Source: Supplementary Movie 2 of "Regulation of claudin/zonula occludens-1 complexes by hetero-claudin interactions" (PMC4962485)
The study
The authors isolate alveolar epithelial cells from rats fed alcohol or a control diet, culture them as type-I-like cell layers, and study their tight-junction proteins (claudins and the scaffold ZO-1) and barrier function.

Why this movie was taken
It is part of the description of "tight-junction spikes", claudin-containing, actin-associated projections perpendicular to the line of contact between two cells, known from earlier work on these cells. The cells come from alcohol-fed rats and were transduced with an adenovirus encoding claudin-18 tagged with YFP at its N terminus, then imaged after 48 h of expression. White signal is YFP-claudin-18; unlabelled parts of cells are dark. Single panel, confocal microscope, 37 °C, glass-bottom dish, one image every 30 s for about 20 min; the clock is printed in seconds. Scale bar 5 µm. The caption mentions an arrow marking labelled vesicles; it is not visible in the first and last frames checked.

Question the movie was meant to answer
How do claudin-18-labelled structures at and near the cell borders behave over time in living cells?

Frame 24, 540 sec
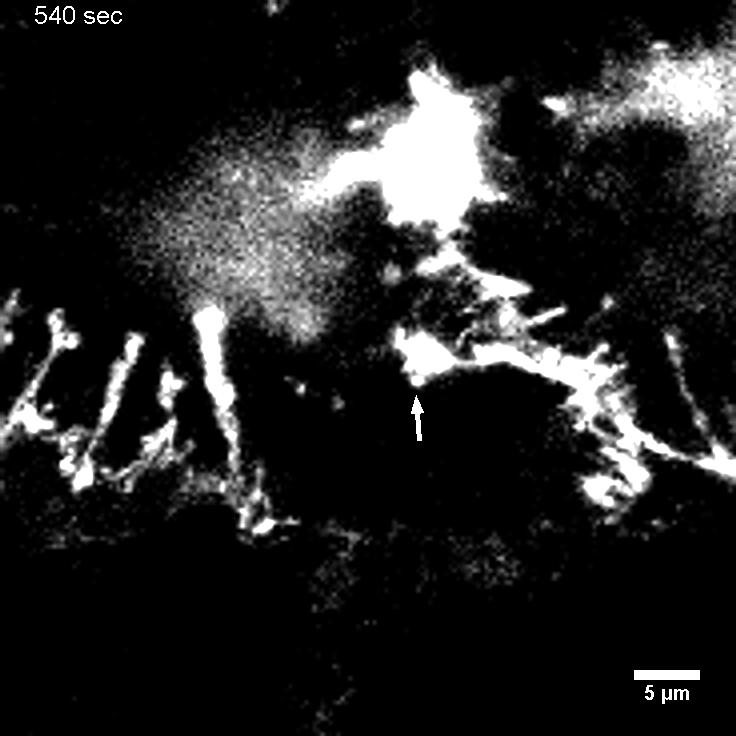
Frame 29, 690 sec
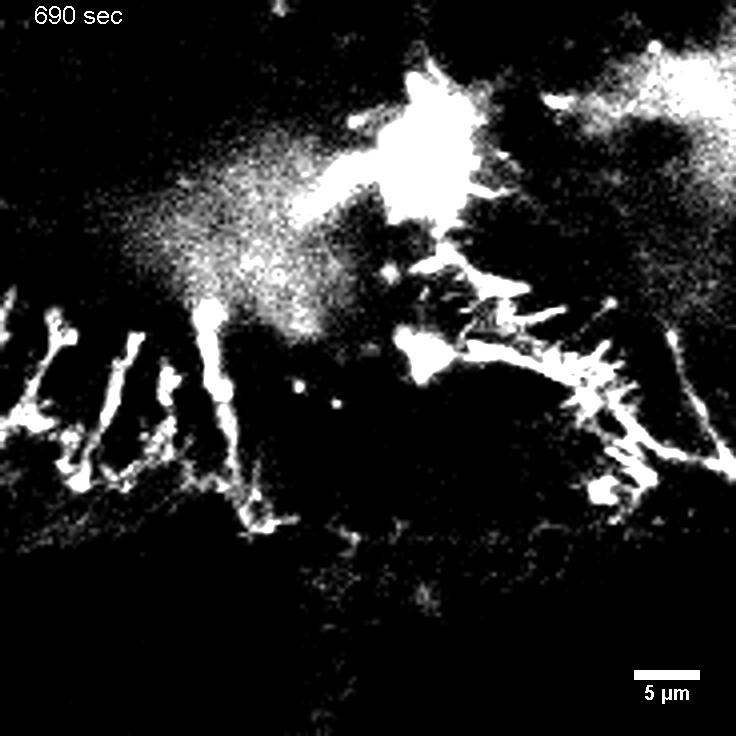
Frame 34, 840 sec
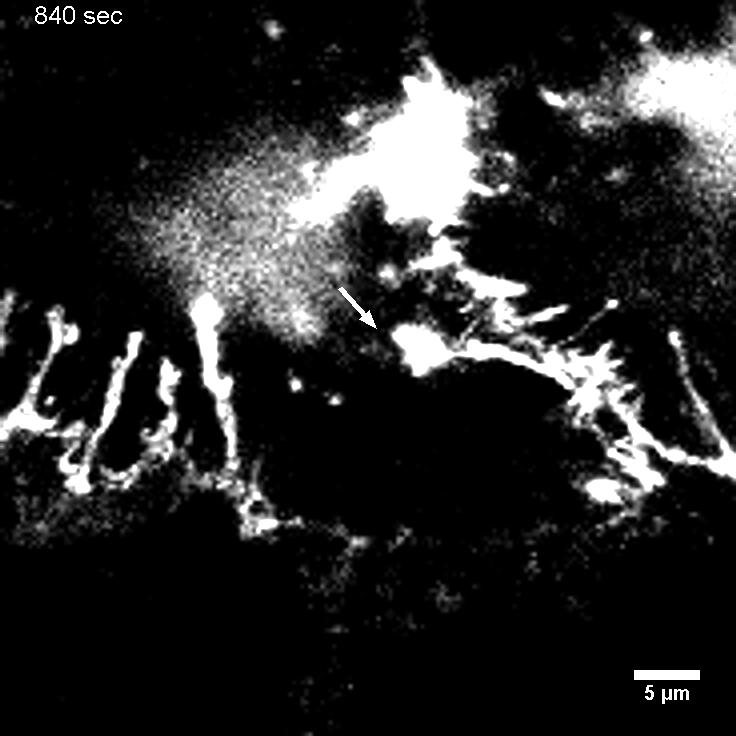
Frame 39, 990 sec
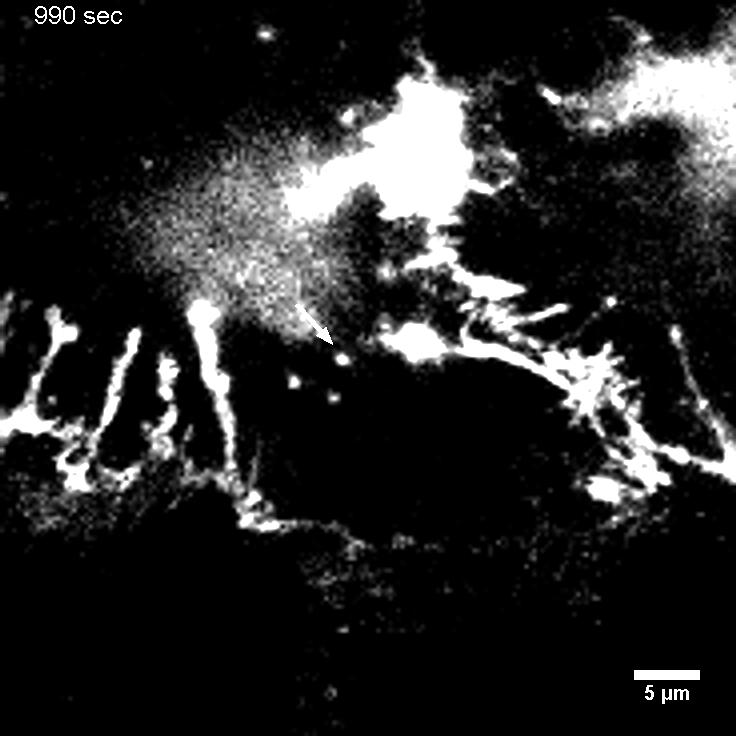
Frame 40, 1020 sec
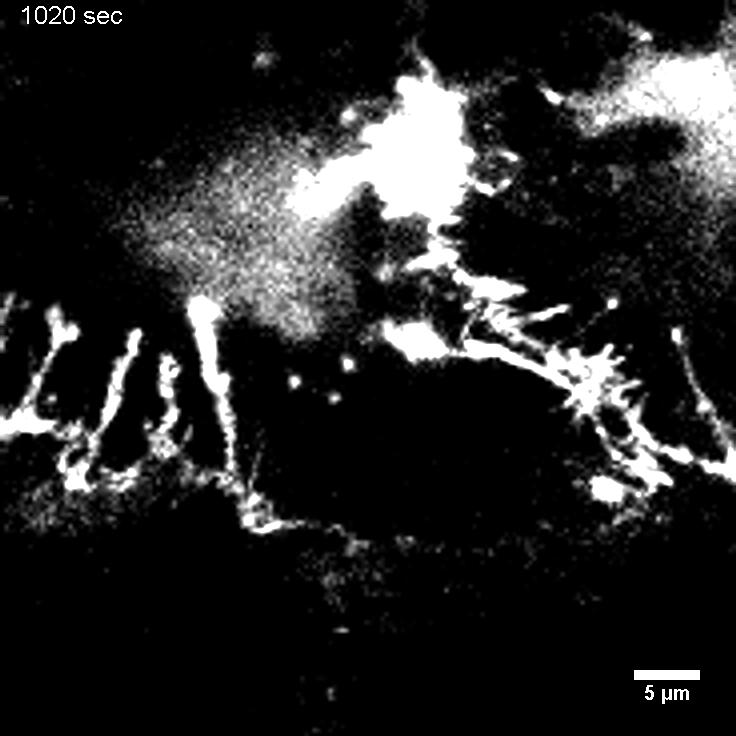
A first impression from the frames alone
Spike tip extends a beaded finger, shortens, and a free punctum stands about 3 µm away. Seen: the tip draws out from 870 s and is a beaded finger at 960 s. At 990 s the tip is shorter and a compact punctum lies beyond it; the punctum is still separate at 1020 s. Inference: stretching, scission and recoil would make a spike end an endocytic site and would remove claudin from a junction-associated structure without dismantling the spike. The cut falls between frames, and a faint resident punctum lay almost at the same place, so origin from the tip is unproven.

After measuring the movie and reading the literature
Claudin spike tip stretches, then a spot appears
A bright claudin-18 structure at a lung cell border draws out a short finger, and half a minute later the finger is shorter and a bright free spot lies about 3 µm away; the authors already print this one event as a vesicle budding off (their Figure 3d).

The decisive tests cannot be run on this movie: no label traces tip claudin into the spot, both structures are saturated, the cut falls in a 30 s gap, and dynamin or actin were not blocked during imaging.

Tight-junction spikes are claudin-rich projections at contacts between alveolar epithelial cells. In this one event, a blunt spike end draws out about 1.9 µm between 840 and 960 s and loses about 0.8 µm in the next 30 s. Of 34 frame-to-frame steps, that retraction is the largest at three thresholds. In the same interval a saturated spot appears 3.1 µm from the tip: disc mean 205 against 19-42 in the five frames before, with neighbouring puncta unchanged. It is still there at 1020 s. The observation is confirmed.

The interpretation is partly supported. I give about 57% to a claudin-18 carrier leaving the tip. Among 894 bright detections only six lacked a predecessor: three drawn arrows, one fast vesicle, the authors' fusion vesicle and this spot. In the one other movie, the one marked claudin-5 sequence also lengthens, shortens by about 1.1 µm and shows a spot near the former tip, but the finger is faint, the change nearly vanishes at a higher threshold, and a similar faint spot was present at 480 s.

Several results go against the reading. The new spot lies about 0.3 µm from the drift-corrected site of a punctum that was bright until about 420 s; that punctum also jumped 6-7 px in single steps, so the new spot's movement does not exclude it (about 23%). A vesicle elsewhere seems to travel about 2.3 µm in one interval, and new-spot hits rise to 22 of 1105 at a lower cut, so an unrelated arrival keeps about 19%. Blob area shows no clear loss. Scission, recoil, endocytosis and removal of claudin are inferred.

The event is not new. Figure 3d prints frames 870-990 s with an arrow following the tip and then the free spot, and the text says vesicles bud from spikes. Figure 2g,h shows claudin-18 from spikes inside neighbouring cells. Dynasore reduced spikes in alcohol-exposed cells, which does not test scission at a tip. The nearest other work describes claudin uptake into neighbouring cells without a significant dynamin effect and VE-cadherin trans-endocytosis.

What remains is the size and timing of one shape change, and the caveat that the printed budding example ends beside an older punctum site. It should score low.

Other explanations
1) The resident punctum, dim since about 500 s, returned to the focal plane or received another carrier: about 23%. For: position within about 4 px after drift correction; earlier brightness fluctuation (peak 139 to 230 in one step) and position jumps of 6-7 px, so the new spot's 8 px move does not clearly separate the two. Against: peak rises from 50 to 253 (saturated) in one step while neighbours are unchanged.
2) An unrelated mobile vesicle entered while the tip retracted by itself: about 19%. For: single plane, 30 s interval, a vesicle elsewhere appears to move about 2.3 µm in one interval, fainter arrivals are common (22 of 1105). Against: it needs a coincidence with the largest of 34 tip retractions.
3) Display, drift or splice artefact: about 1%. Drift is at most 0.7 px, the spot persists in a second frame, and the finger is not joined to the drawn arrow at any of three thresholds.

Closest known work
Nearest: PMC4962485 (source, opened): same event, same frames, same reading as budding. Left as new: only the measurements and the resident-punctum caveat.
PMC5557494 (opened, passages): claudins are endocytosed into neighbouring cells in double-membrane vesicles; for claudin-5 this depends on clathrin and caveolin pathways, not significantly on dynamin. Same: claudin leaves contacts in vesicles. Differs: MDCK cells, no spike-tip fingers in the passages read.
PMC3946293 (opened, passages): VE-cadherin trans-endocytosis with live imaging of budding vesicles; endothelial adherens junctions.
PMC3291620 (not opened; abstract): claudin-1 and -2 recycling in MDCK cells.

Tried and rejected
Signal conservation: unusable, both saturated. Blob area as mass: change within frame variation. Column-height profile of the finger: mixed with the drawn arrow and satellites. New-spot rate in Supplementary Movie 1: hits include arrows and a crowded vesicle region, so no rate is claimed. My earlier description of the 120 s hit as an edge object is replaced: it looks like a fast vesicle. My earlier argument that the new spot moves unlike the resident is weakened by the resident's own jumps. Unmarked spikes were not measured one by one. The pemphigus desmoglein search gave no closer match.

